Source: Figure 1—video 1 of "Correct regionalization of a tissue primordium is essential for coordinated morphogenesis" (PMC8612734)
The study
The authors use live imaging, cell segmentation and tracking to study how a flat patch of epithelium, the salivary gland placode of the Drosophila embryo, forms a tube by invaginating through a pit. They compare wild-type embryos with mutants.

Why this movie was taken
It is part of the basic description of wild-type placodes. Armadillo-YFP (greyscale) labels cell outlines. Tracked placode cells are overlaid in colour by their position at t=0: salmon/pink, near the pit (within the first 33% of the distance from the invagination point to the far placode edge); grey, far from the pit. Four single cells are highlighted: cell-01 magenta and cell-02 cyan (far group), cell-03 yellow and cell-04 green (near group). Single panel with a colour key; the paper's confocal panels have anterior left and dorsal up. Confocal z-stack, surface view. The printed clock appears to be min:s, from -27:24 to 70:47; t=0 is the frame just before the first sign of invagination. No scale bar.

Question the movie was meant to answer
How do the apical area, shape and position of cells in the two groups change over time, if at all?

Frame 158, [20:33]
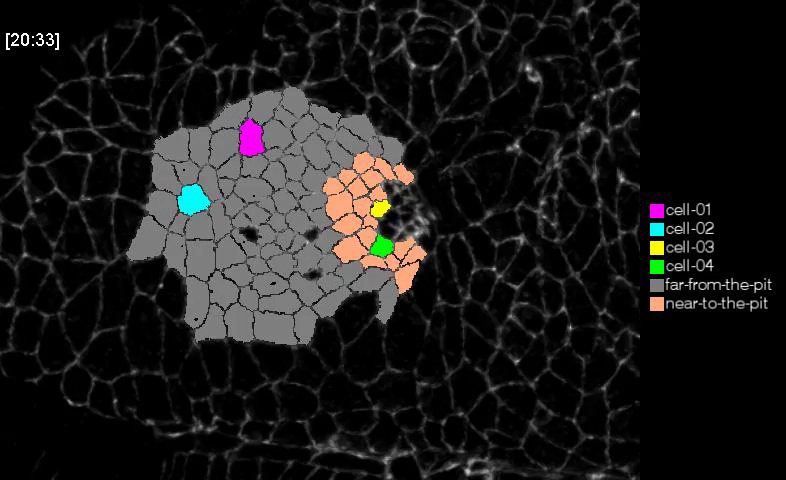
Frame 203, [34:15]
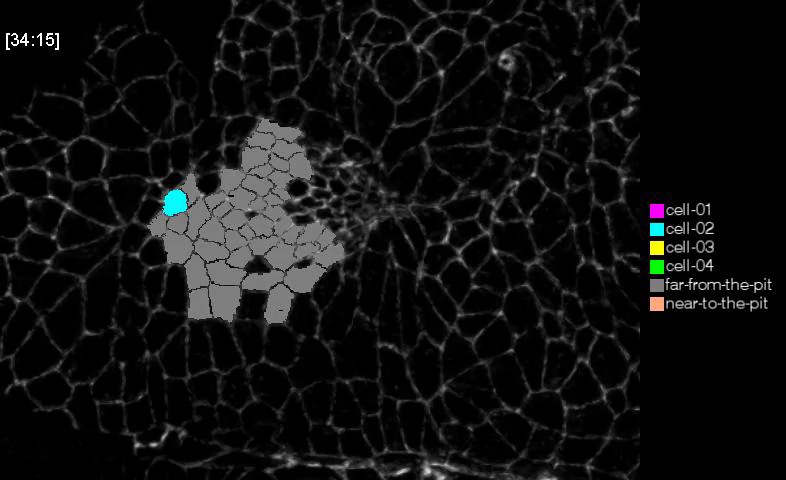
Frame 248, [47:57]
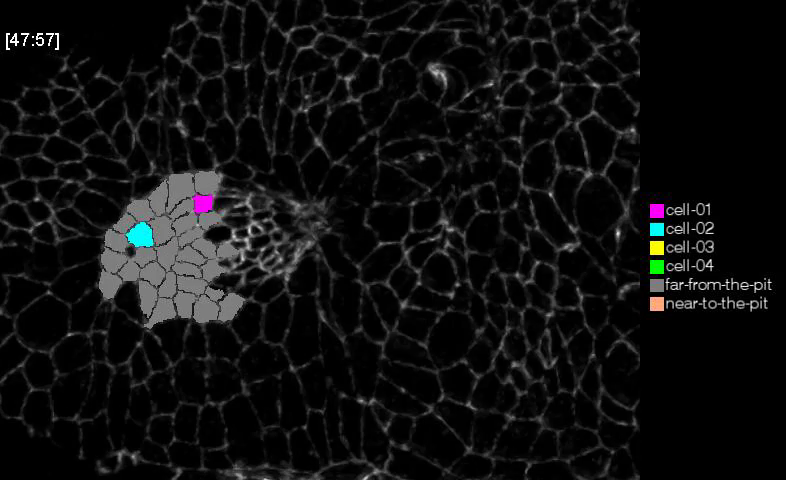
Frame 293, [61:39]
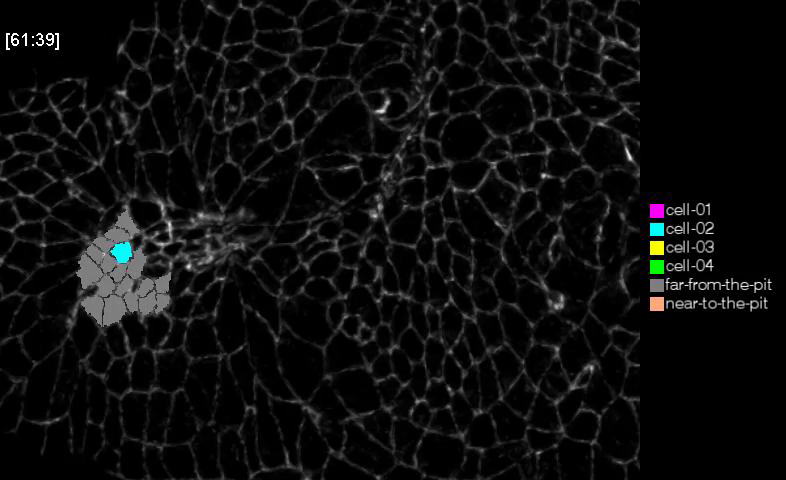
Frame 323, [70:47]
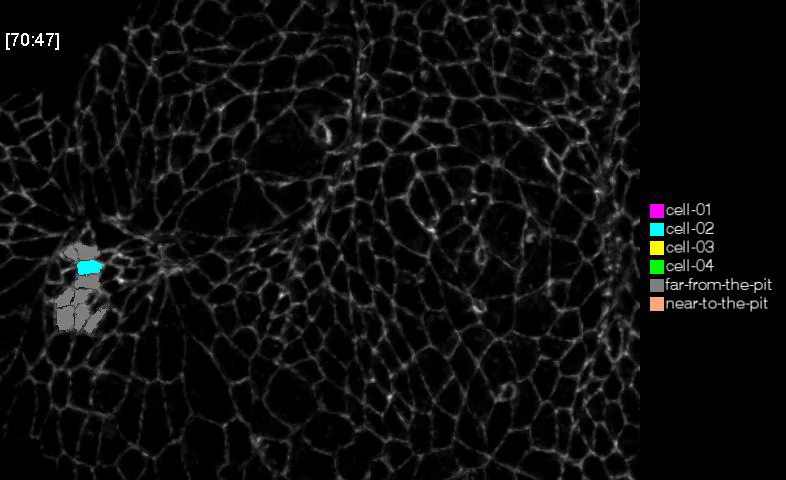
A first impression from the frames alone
Constriction passes through the far group as a sharp travelling front, so fate at t=0 does not fix the behaviour. Seen: from about 25 min to 60 min, broad far apices lie directly beside small, thick-walled, Armadillo-rich apices, with few intermediate sizes, and this border moves anteriorly through the far group while the packed zone keeps roughly the same length until late. Inference: cells may switch into constriction on arriving at a set distance from the pit, by a moving transcriptional or signalling domain, by mechanical triggering from constricted neighbours, or by passive tilting over the pit lip. The sharpness suggests a switch more than a slow gradient, but tilt could exaggerate it.

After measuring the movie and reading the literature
Cells shrink mostly gradually as they near pit
In this fly embryo, cells that start far from the forming salivary-gland pit shrink their outer faces as they come near it, as the paper already reports, and the sharp moving edge seen in the movie is probably mainly the place where the coloured cell-tracking overlay stops, laid over a mostly gradual change.

Two tests that would decide this could not be run: tilt-corrected areas, and areas with the tracking overlay removed. What follows is from rendered movies.

The salivary gland placode is a flat disc of cells that sinks through an off-centre pit. The first reader saw, from 25 to 60 min, broad far cells directly beside small bright ones, with the border sweeping through the far group, and suggested a switch.

The packed field is real, bright-walled, and its border moves anteriorly. But that border is exactly where the grey overlay ends, and the overlay hides membranes on one side only.

I segmented cells on both sides at 19 time points. Packed cells were smaller than tracked edge cells in 19 of 19, which a step and a gradient both predict. Inside the overlay, edge cells were smaller than deep cells in 18 of 18, which a pure step does not predict, yet smaller than middle cells in only 13 of 19. Pooled median area falls from 8.3 far out to 4.4 at the overlay edge and 2.3 near the focus, unevenly, with one size peak. A line beats a single step, but a line plus a 1.4-fold step at the border is best. My synthetic control was a larger step, so it does not exclude a small one. Cells leaving the overlay changed area by 0.87 (n=81), against 0.95 for cells staying (n=500), with wide scatter. Thirteen tracks had shrunk to about 0.6 by 7 min before loss, then stayed flat. The packed field lengthened about twofold instead of staying constant.

Tilt alone fits poorly, because circumferential narrowing is the stronger, but tilt was not measured. In one other wild-type embryo area is graded with distance, though flat within 18 um of the pit, and medial-myosin colour falls more steeply. One uncovered panel of this movie looks graded.

The biological core is the source paper's own conclusion: cells switch to constriction as they near the pit, a 'standing wave' through which they flow, plotted in its Figs 1-3. It proposes expanding Fkh and Hkb as trigger and leaves room for mechanical feedback. This movie tests no trigger.

I conclude that position dependence is published and the change is mainly graded (about 75%), with the overlay edge probably the main source of the sharp look (about 60%). A small extra drop just before internalisation remains possible. Caveats: pit focus placed by hand, uncertain scale, unverified segmentation, two embryos measured, three other movies judged by eye.

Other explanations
1. Sharp switch at a set distance. For: 1.4-fold residual step, best free step at the border; myosin colour falls steeply at 15-26 um in one embryo. Against: 21 um logistic width, slopes on both sides, one-peaked sizes, tracks shrunk before loss. About 15% for area; a myosin threshold remains open.
2. Tilting over the lip only. For: the residual step lies where cells leave the surface; the 2018 paper measures tilt towards the pit. Against: circumferential narrowing is the stronger, and radial length is unchanged just past the border; medial myosin is high near the pit. About 10% as sole cause; not excluded as a contributor, since no tilt was measured.
3. Expanding Fkh/Hkb, then Fog, sets when cells constrict. For: source text and Fig 5. Untested here.
4. Mechanical relay from constricted neighbours, as in the endoderm. The source contrasts the placode with this but says feedback also plays a role. Untested here.
5. Fixed clock time instead of position. For: the mean far curve bends at about 20 min (Fig 1E). Against: losses in 13 tracks span 22.8-63.9 min and area varies with position in pooled frames of 2 of 2 embryos. I did not fit time and distance together.

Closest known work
NEAREST: PMC8612734 (source; opened). Same: t=0 position does not fix behaviour, and constriction stays near the pit as cells flow in. Differs: calls it smooth and makes no claim of a sharp areal front.
PMC6089598 (2018, same group; passages read): radially patterned constriction, wedging and tilt in early budding; no later far-cell switch in the passages read.
PMC12043239 (2025; passages read): restates the standing wave; transcriptomic.
PMC5338918 (search abstract only, not opened): Fkh-dependent fog coordinates salivary-gland constriction.
Bailles et al. 2019 (endoderm wave): known only through the source's Discussion; not found in a check.
LEFT AS NEW: only a possible 1.4-fold extra drop at the border, confounded with the overlay edge.

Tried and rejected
First overlay segmentation left gaps near coloured cells; replaced. First segmentation of Fig 2-video 1 merged cells (areas up to 500 um2); redone. In the redo, frame 130 had no detectable pit hole and was dropped. Linking gave only 13 usable pit-side tracks, not filtered for far cells. Armadillo across the border dropped: overlay covers far membranes. Fig 3 movies not segmented. Tilt correction, a 1.4-fold synthetic step and a joint time-distance fit not done; no calls left.

